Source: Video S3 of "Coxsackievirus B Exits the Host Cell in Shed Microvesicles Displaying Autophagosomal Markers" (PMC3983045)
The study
The authors put the gene for "fluorescent timer" protein into coxsackievirus B3 (Timer-CVB3) and use it to follow infection in several cultured cell types.

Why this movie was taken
It is an enlarged view of one area (region 2) of a wider time-lapse, Video S1, made to look closely at infected cells. Neural progenitor and stem cells (NPSCs, grown from neurospheres; probably mouse) were differentiated for 5 days, then infected (moi 0.1 in the methods). Single panel: grey is Hoffman modulation contrast, merged with green and red fluorescence. Timer protein, made with the viral proteins, is green when newly made and matures to red over many hours; overlap looks yellow. No clock, scale bar or labels are visible in the two frames seen. The caption mentions a 6-hour span; the text says images every 15 min for 7 h, the methods every 10 min, so the interval is unsure. A related figure shows 47 to 53 h after infection; the exact start of this clip is not stated.

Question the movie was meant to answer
Where is the timer signal in this region, and do its colour, its distribution or the cell's appearance change over the hours filmed?

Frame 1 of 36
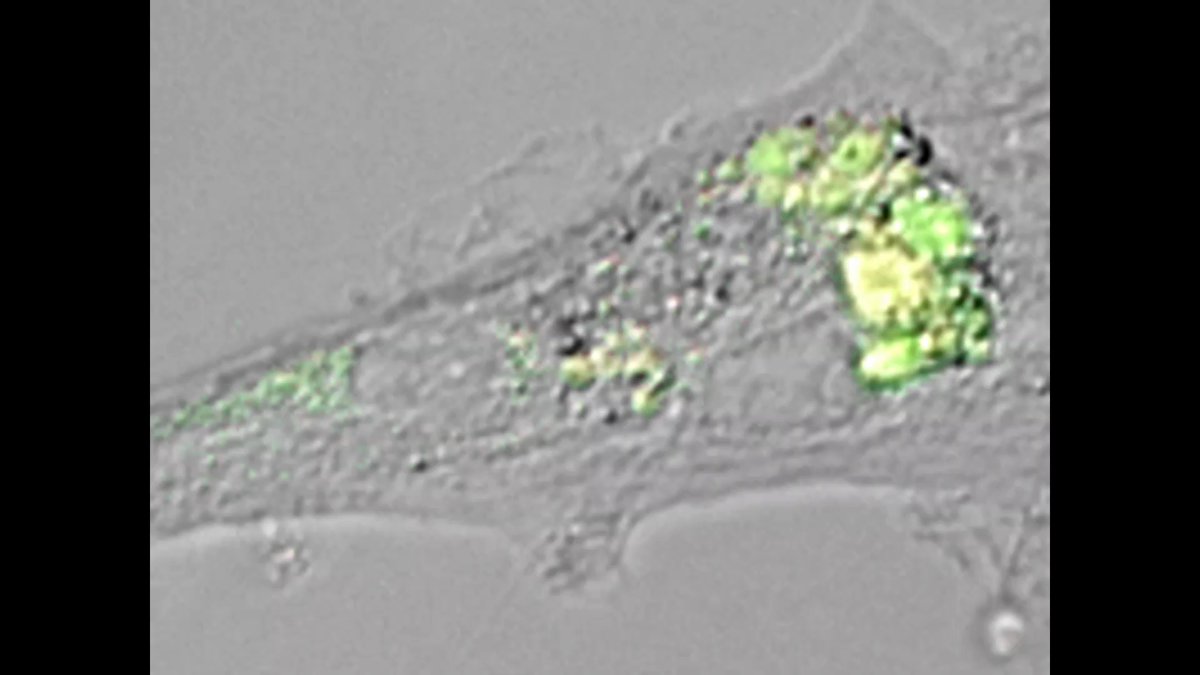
Coxsackievirus B3 is a positive-strand RNA virus that enters a cell, has its genome translated into one polyprotein and, in enteroviruses generally, reshapes cell membranes into replication sites and co-opts autophagy before often lysing the host. Here the genome also encodes timer protein, so fresh signal reports recent viral translation, while matured signal marks protein made many hours earlier. The movie asks whether differentiated progenitor cells keep, move, age or release this material.

At the start, the signal-bearing cell or cells are still spread and attached, with taut, concave margins and no rounding or blebbing, so infection has not yet destroyed them. Most timer sits in a crowded cluster of rounded bodies curving beside a smooth oval area, probably a nucleus. Neighbouring bodies differ in age: some hold mainly new protein, others a mix of new and matured, suggesting that they filled at different times. A smaller mixed-age cluster lies further along, and fine, mostly new puncta occupy the tapering end, next to another smooth area that may be a second nucleus.

Free timer should spread through the cytosol, so this confinement suggests enclosure in vesicles or aggregation. The large bodies could be autophagic compartments, but engulfed debris from infected neighbours is also possible; one frame cannot distinguish them.

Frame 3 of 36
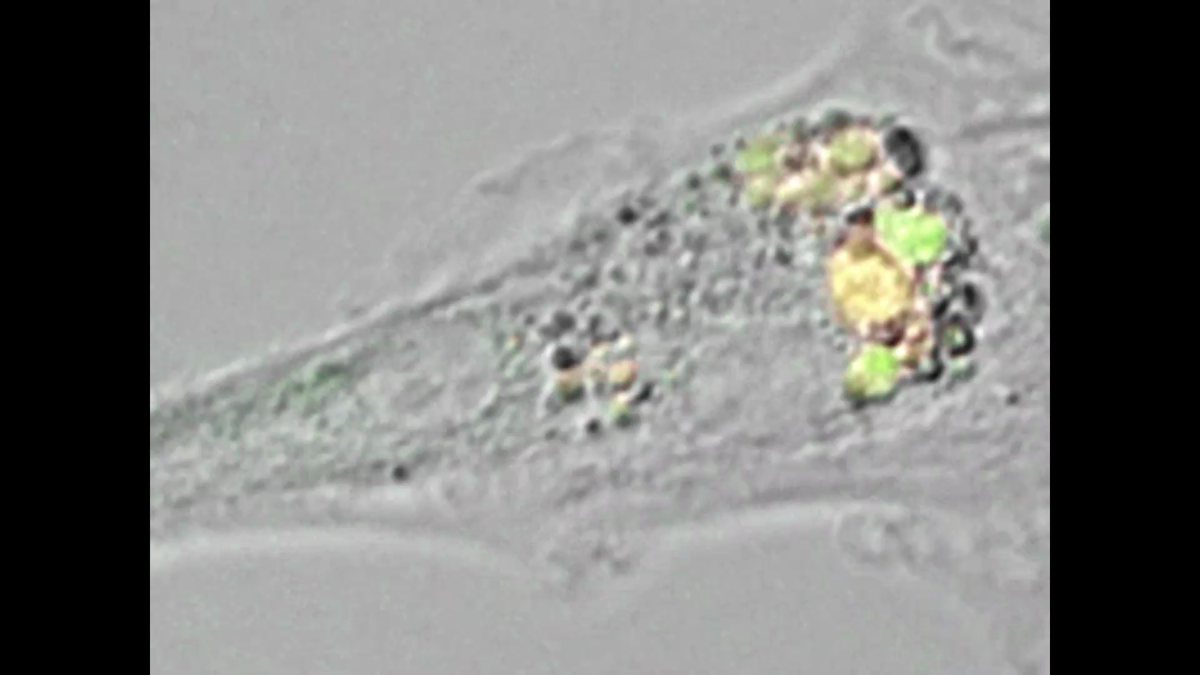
The cell holds its viral protein in the same separate bodies over these first intervals, probably 20 to 30 minutes. A body of mostly new timer still presses against one of mixed age without their signals blending, so their contents are not exchanging freely. The lower body goes from elongated to rounder, as a deformable, membrane-bound compartment might, although a focus shift could contribute.

Most bodies lose new-timer signal relative to matured signal. The puncta in the tapering end blur into a faint patch whose total new-timer signal barely falls, so defocus explains their softening better than loss. Timer maturation takes hours, and infected cells elsewhere in the same recording shift by a similar amount at the same moment. Bleaching, exposure or display common to the field is therefore likelier than ageing or acidification inside these compartments. Unlabelled round granules crowd the cluster's rim, possibly vacuoles or lipid droplets. The smooth oval near the tapering end now shows a clearer outline with internal detail, strengthening the case for a second nucleus. The cell stays spread, with no sign of lysis.

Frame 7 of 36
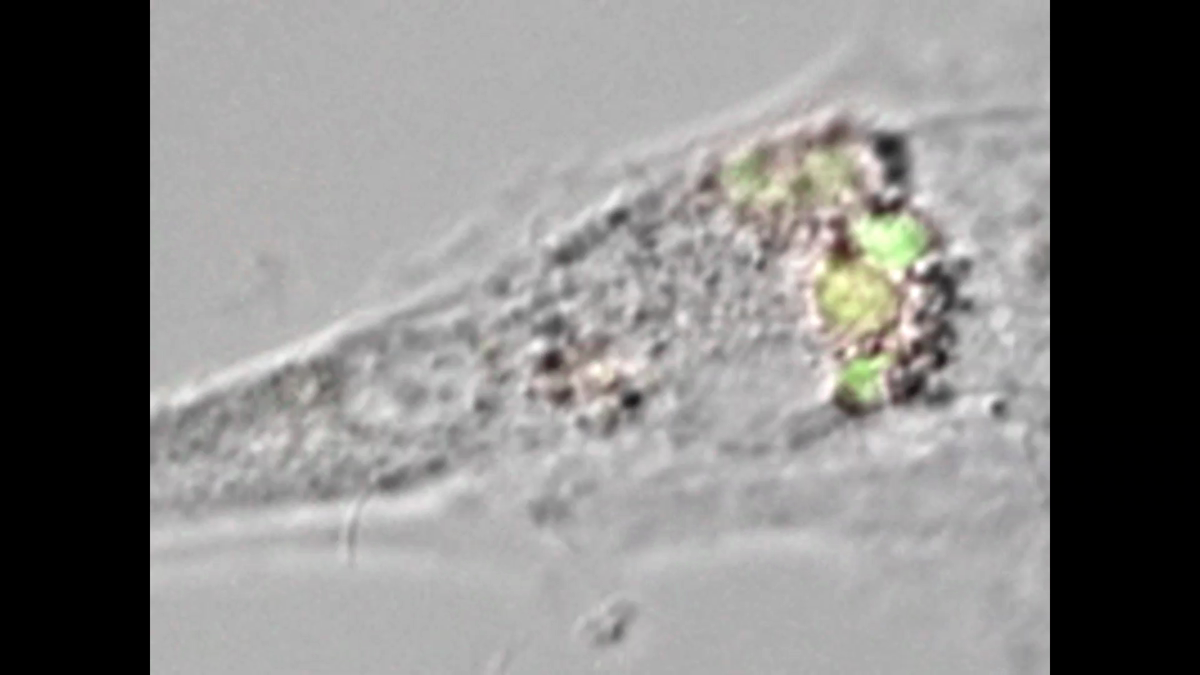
The cell keeps its largest deposits of viral protein in place for roughly another 40 to 60 minutes, while the tapering end loses most of its visible new timer, largely in the first interval. That drop is too fast for ageing; transport, degradation, bleaching or a weak signal slipping below the displayed range could all cause it. The large mixed-age body flips between more new and more matured timer and ends closer to new, the reverse of maturation. Fresh protein could be entering it, but imaging changes are likelier. The upper bodies and smaller cluster dim and blur.

The cell also remodels its edges: the thin veil along the upper margin fades, the ragged tab on the lower margin disappears, and the lamella there spreads outward to fill its concave arcs. That is the behaviour of a living, adherent cell.

The oval near the tapering end holds a nucleolus-like spot in several frames, and the one beside the main cluster has a smooth outline. Two nuclei are now likely, in one binucleate cell or two overlapping cells.

A particle carrying matured timer passes through the medium in one frame. It could be a shed vesicle or dead-cell debris; no release from this cell is seen.

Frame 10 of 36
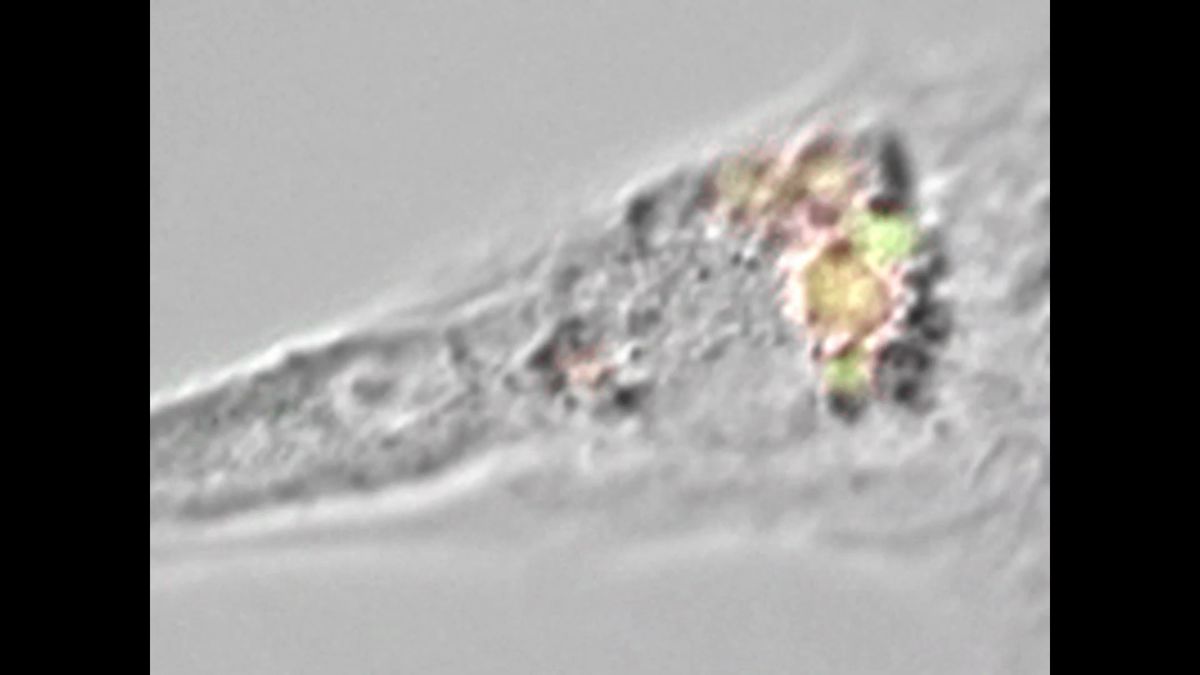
The cell still keeps its viral protein in separate bodies, and over roughly 30 to 45 minutes their balance swings back toward matured timer. The large mixed-age body and the upper pair change most, while the smaller distant cluster is now mainly matured. Ageing with little new supply would push them this way, but much of the shift comes in one early step across several bodies, as the whole view softens, so focus or exposure probably contributes. This reversal makes my earlier suggestion of fresh protein entering the large body unlikely. The two mostly-new bodies pale yet stay distinct from their older neighbour, so the contents still do not visibly mix.

The nucleus near the tapering end keeps its nucleolus-like spot and has shifted slightly toward the tip. A notch and a fine boundary appear between this end and the granular region holding the cluster, which favours two overlapping cells over one binucleate cell. The margin shifts locally there, but neither cell rounds up, detaches or lyses, so any viral damage remains limited.

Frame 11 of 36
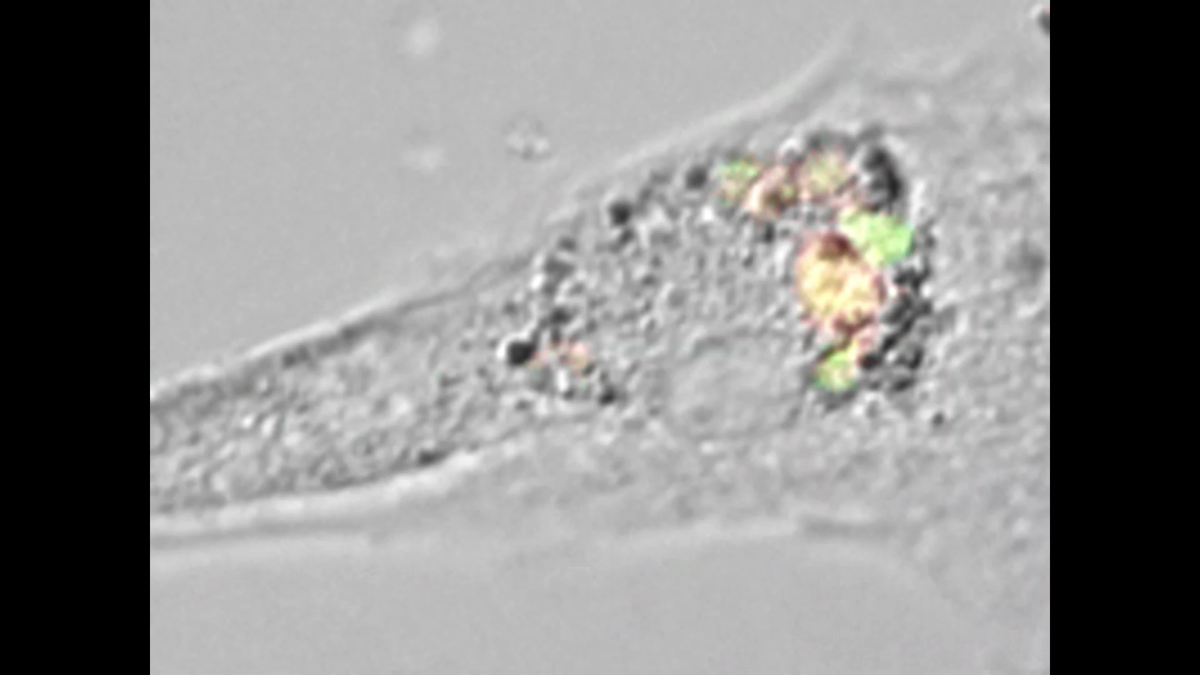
The cell probably did little to its viral protein in this single interval of about 10 to 15 minutes; a change in focal plane now shows more clearly how that protein is packaged. The matured-timer halo around the large mixed body shrinks to its edge, with a darker matured cap at one end, while the two mostly-new bodies beside it regain strong signal with clear borders. Their paling in my last note was therefore probably defocus, not loss or ageing. The upper group resolves into at least three bodies of different age, supporting separate filling or separate uptake.

The nucleus beside the cluster now has a clear envelope outline and faint internal detail, while the one near the tapering end disappears from view. The two nuclei probably lie at different heights, which fits overlapping cells, but the notch between them is less evident, so a binucleate cell remains possible. Particles in the medium carry no visible timer, so they do not show viral release. The cell stays spread and intact.

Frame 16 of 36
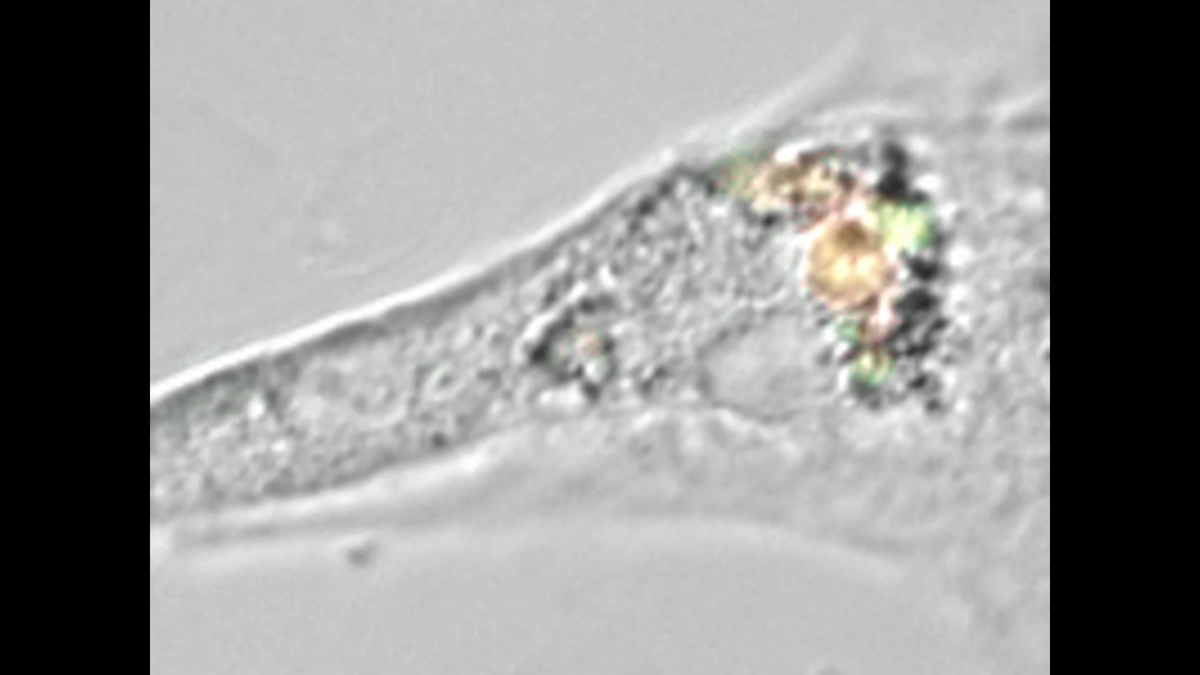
Over roughly 50 to 75 minutes, the cell repacks its viral protein within the cluster more than it visibly replaces it. The large mixed body shortens from an oval into a compact sphere and keeps its dark matured cap, as a membrane-bound compartment with fluid contents might. Its balance swings strongly toward matured timer midway, with wide matured haloes around several bodies, then returns almost to where it began. Infected cells elsewhere in the same recording swing and recover together, so exposure or display caused this rather than ageing.

The lower body follows the same course: its new-timer signal falls to a minimum midway and then partly recovers, so it shows no special loss. A small new-timer spot appears beside it and could be a fragment. Faint new timer also returns in the tapering end, which means that its earlier disappearance was not complete.

Both nuclei are now outlined together, one with nucleolus-like spots, which weakens my earlier inference that they lie at different heights. The tapering-end nucleus lies nearer the tip than before, so the two are farther apart. Matured-timer particles drift through the medium twice, but their source is unseen. The cell remains spread and unlysed.

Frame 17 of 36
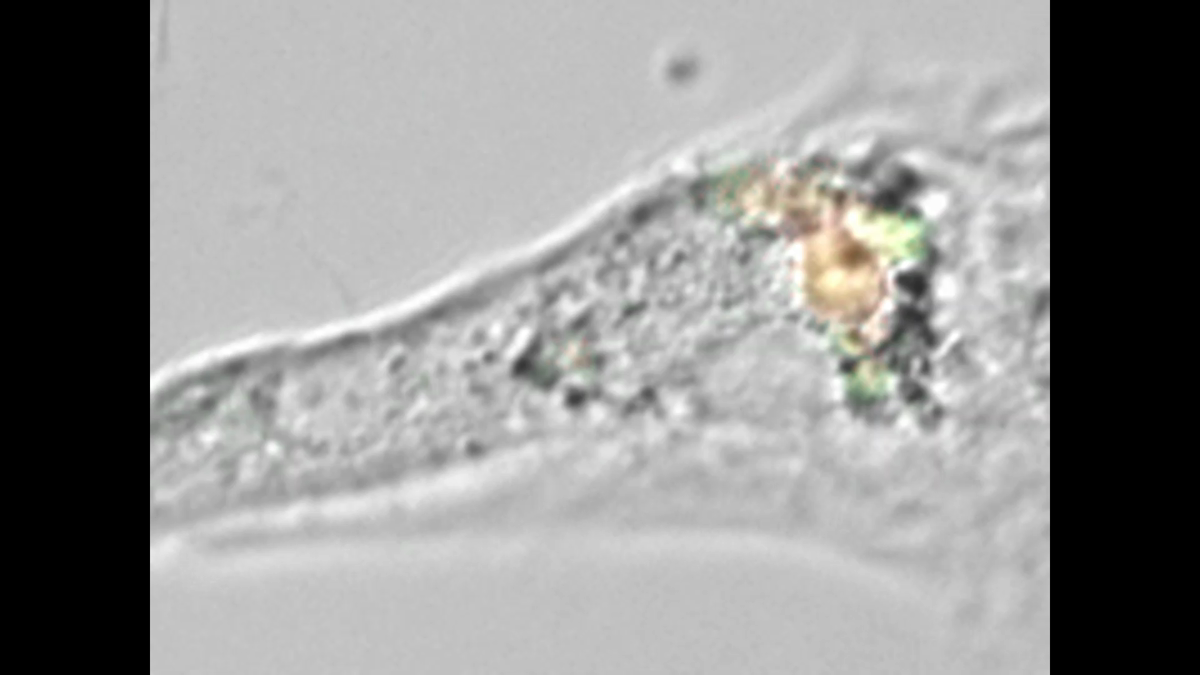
Over this one interval, the cell deforms its viral-protein bodies without visibly merging them. The large mixed body loses its near-spherical shape and bulges toward the upper group, so the rounding in my last note was not a lasting compaction. The neighbouring mostly-new body stretches along its flank, yet the dark matured cap and the age difference between the two persist. Soft, enclosed compartments squeezed by crowded granules, or pulled along the cytoskeleton, could behave this way.

The focal plane also shifts, since both nuclear outlines fade, so part of the shape change may be apparent. The small spot beside the lower body now carries mixed-age signal; that weakens my suggestion that it was a fresh fragment, because maturation is too slow to convert it in minutes. The particle in the medium carries no visible timer, and the cell stays attached and unlysed.

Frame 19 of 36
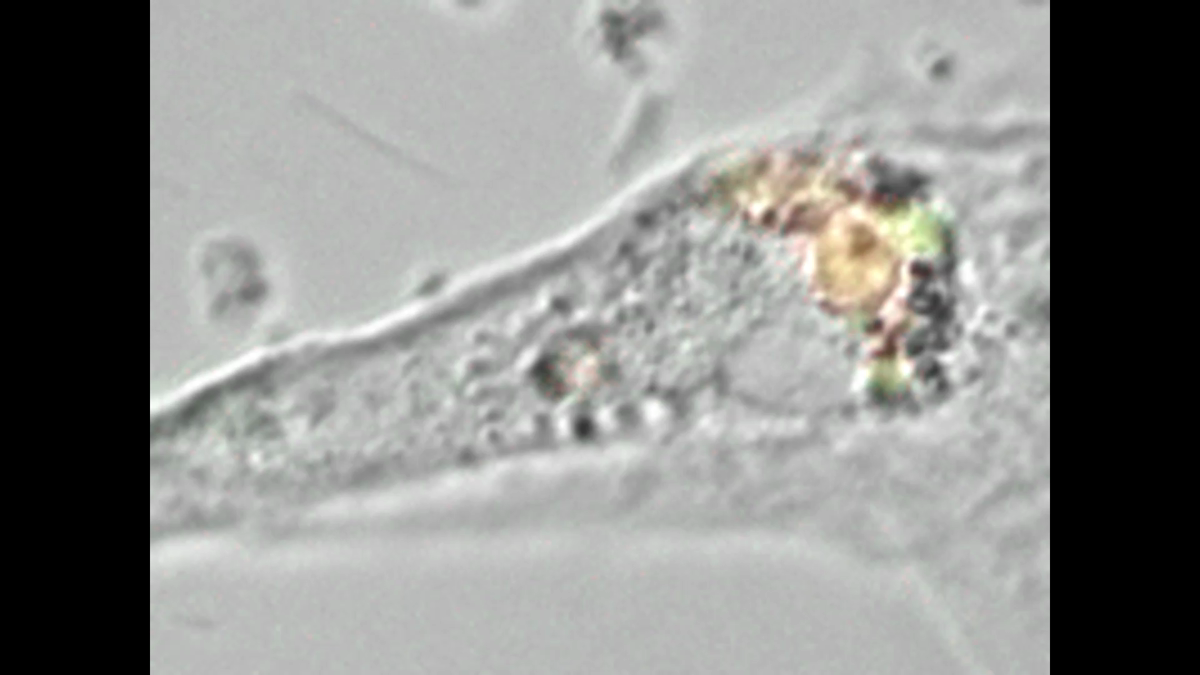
The cell's large mixed-age body springs back to a near-sphere over these two intervals, and the mostly-new body flanking it shortens into a compact shape. Reversible deformation within tens of minutes fits soft, enclosed contents better than a rigid protein aggregate, although sharper focus on the nuclear envelope beside the cluster means part of the change is optical. The dark matured cap and the age difference between the two bodies survive, so they have still not visibly mixed.

The lower body keeps its mostly-new timer. Weak new-timer signal rises in the last interval across the cell and even in the cell-free medium, so a display or exposure change, not fresh translation, explains most of it. It is stronger in the tapering end than in the medium, so some dim new timer probably remains there. In the smaller distant cluster, mixed-age signal now lies within a rounded, dark-edged structure, possibly a vacuole.

Clumps and rod-like debris pass through the medium without visible timer. They may come from dead cells elsewhere, but they show no release here, and this cell remains spread and unlysed.

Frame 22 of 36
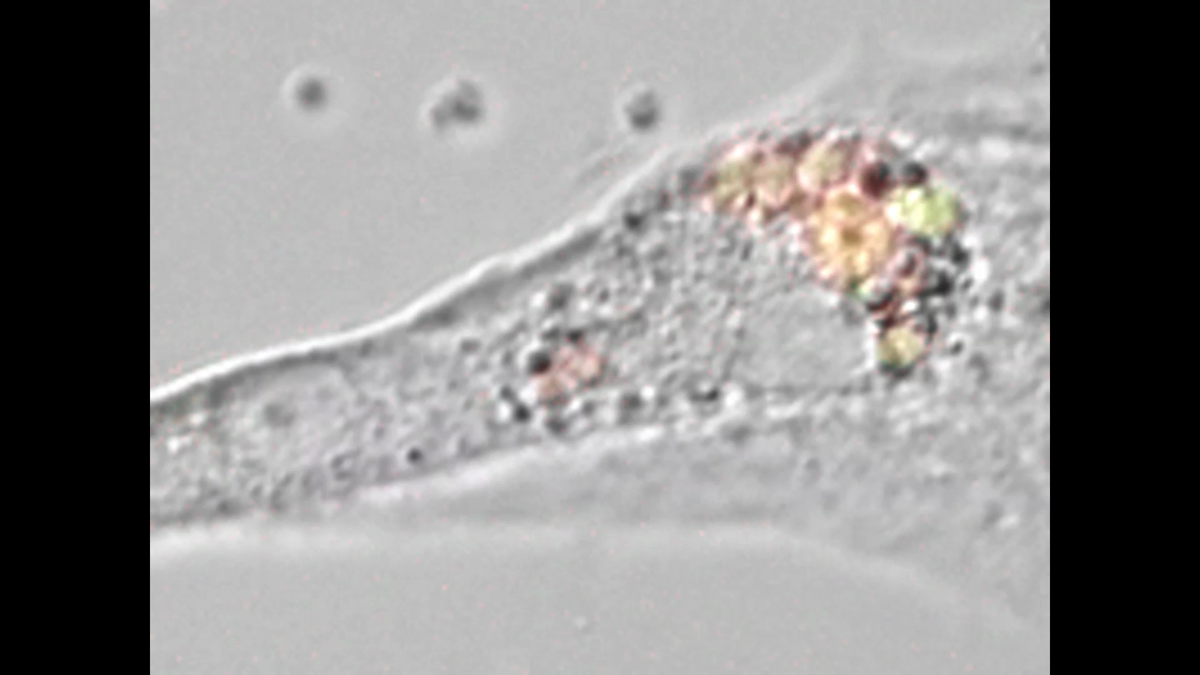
Over roughly 30 to 45 minutes, the cell rearranges material within or around its large mixed-age body while keeping neighbouring stores separate. The body's dark matured spot shifts from near the upper rim to the centre, with a second patch briefly above it, so my "cap at one end" was not a fixed polar cap. A denser inclusion moving in soft contents, or the whole body rolling, could do this; a granule lying over it is also possible.

The upper group again resolves into three rounded bodies, and the dark clump beside them into two round granules, probably through refocusing. Most bodies, including the lower one, then shift toward matured timer in a single interval. Maturation is too slow for that, and matured-channel speckle rises even outside the cell, so exposure or display gain probably contributes.

The smaller distant cluster now looks like several matured-timer lobes beside a dark granule, weakening my single-vacuole reading. The tapering-end nucleus keeps its nucleolus-like spot, and the cell remains spread and unlysed.

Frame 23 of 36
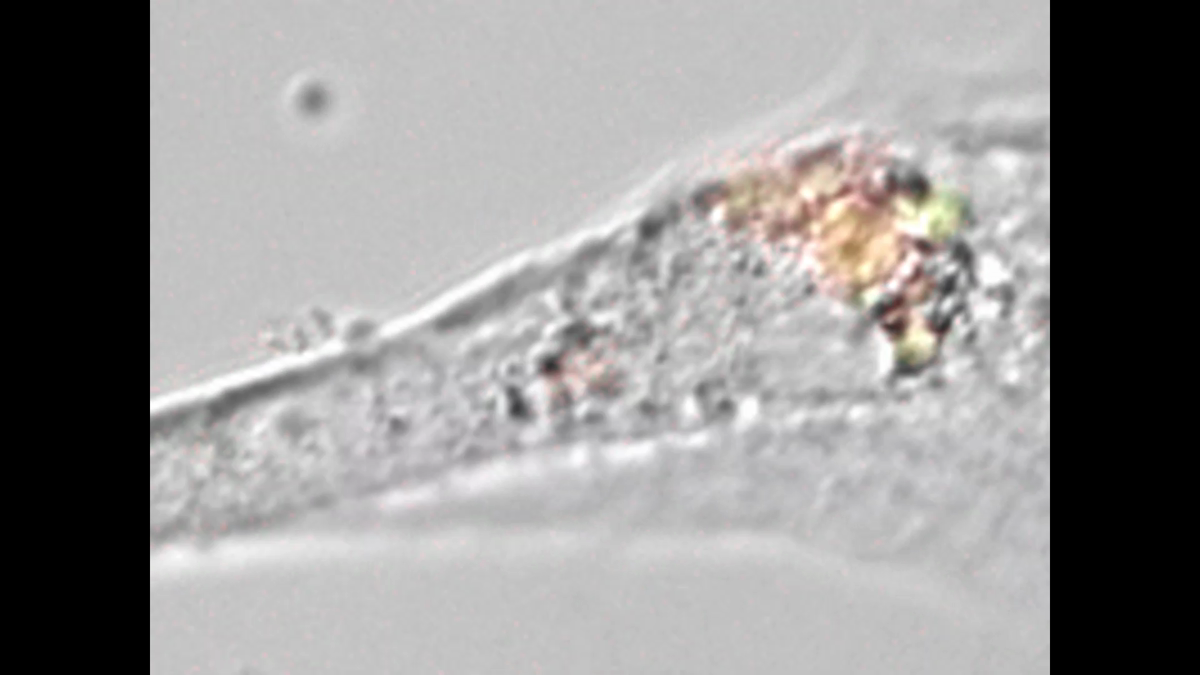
The cell keeps its viral protein stored in the same places over this interval of about 10 to 15 minutes, with no convincing ageing or release. The large mixed-age body lengthens again toward the lower body, another sign of soft contents. Its dark matured spot stays near the centre as the outline changes, which slightly favours an inclusion carried inside it over a granule that happens to lie above it.

The mostly-new body beside it now appears as two unequal lobes, the smaller one against the large body. It could be constricting, or two compartments could have been overlapping all along. The upper bodies blur together and both nuclei fade, so a focus shift probably explains their apparent merging and may contribute to the lobes.

A granular clump without visible timer now sits at the cell's upper margin, while two of the three particles in the medium have gone. It is probably debris that has settled there, though a small membrane protrusion is possible. The cell remains spread and unlysed.

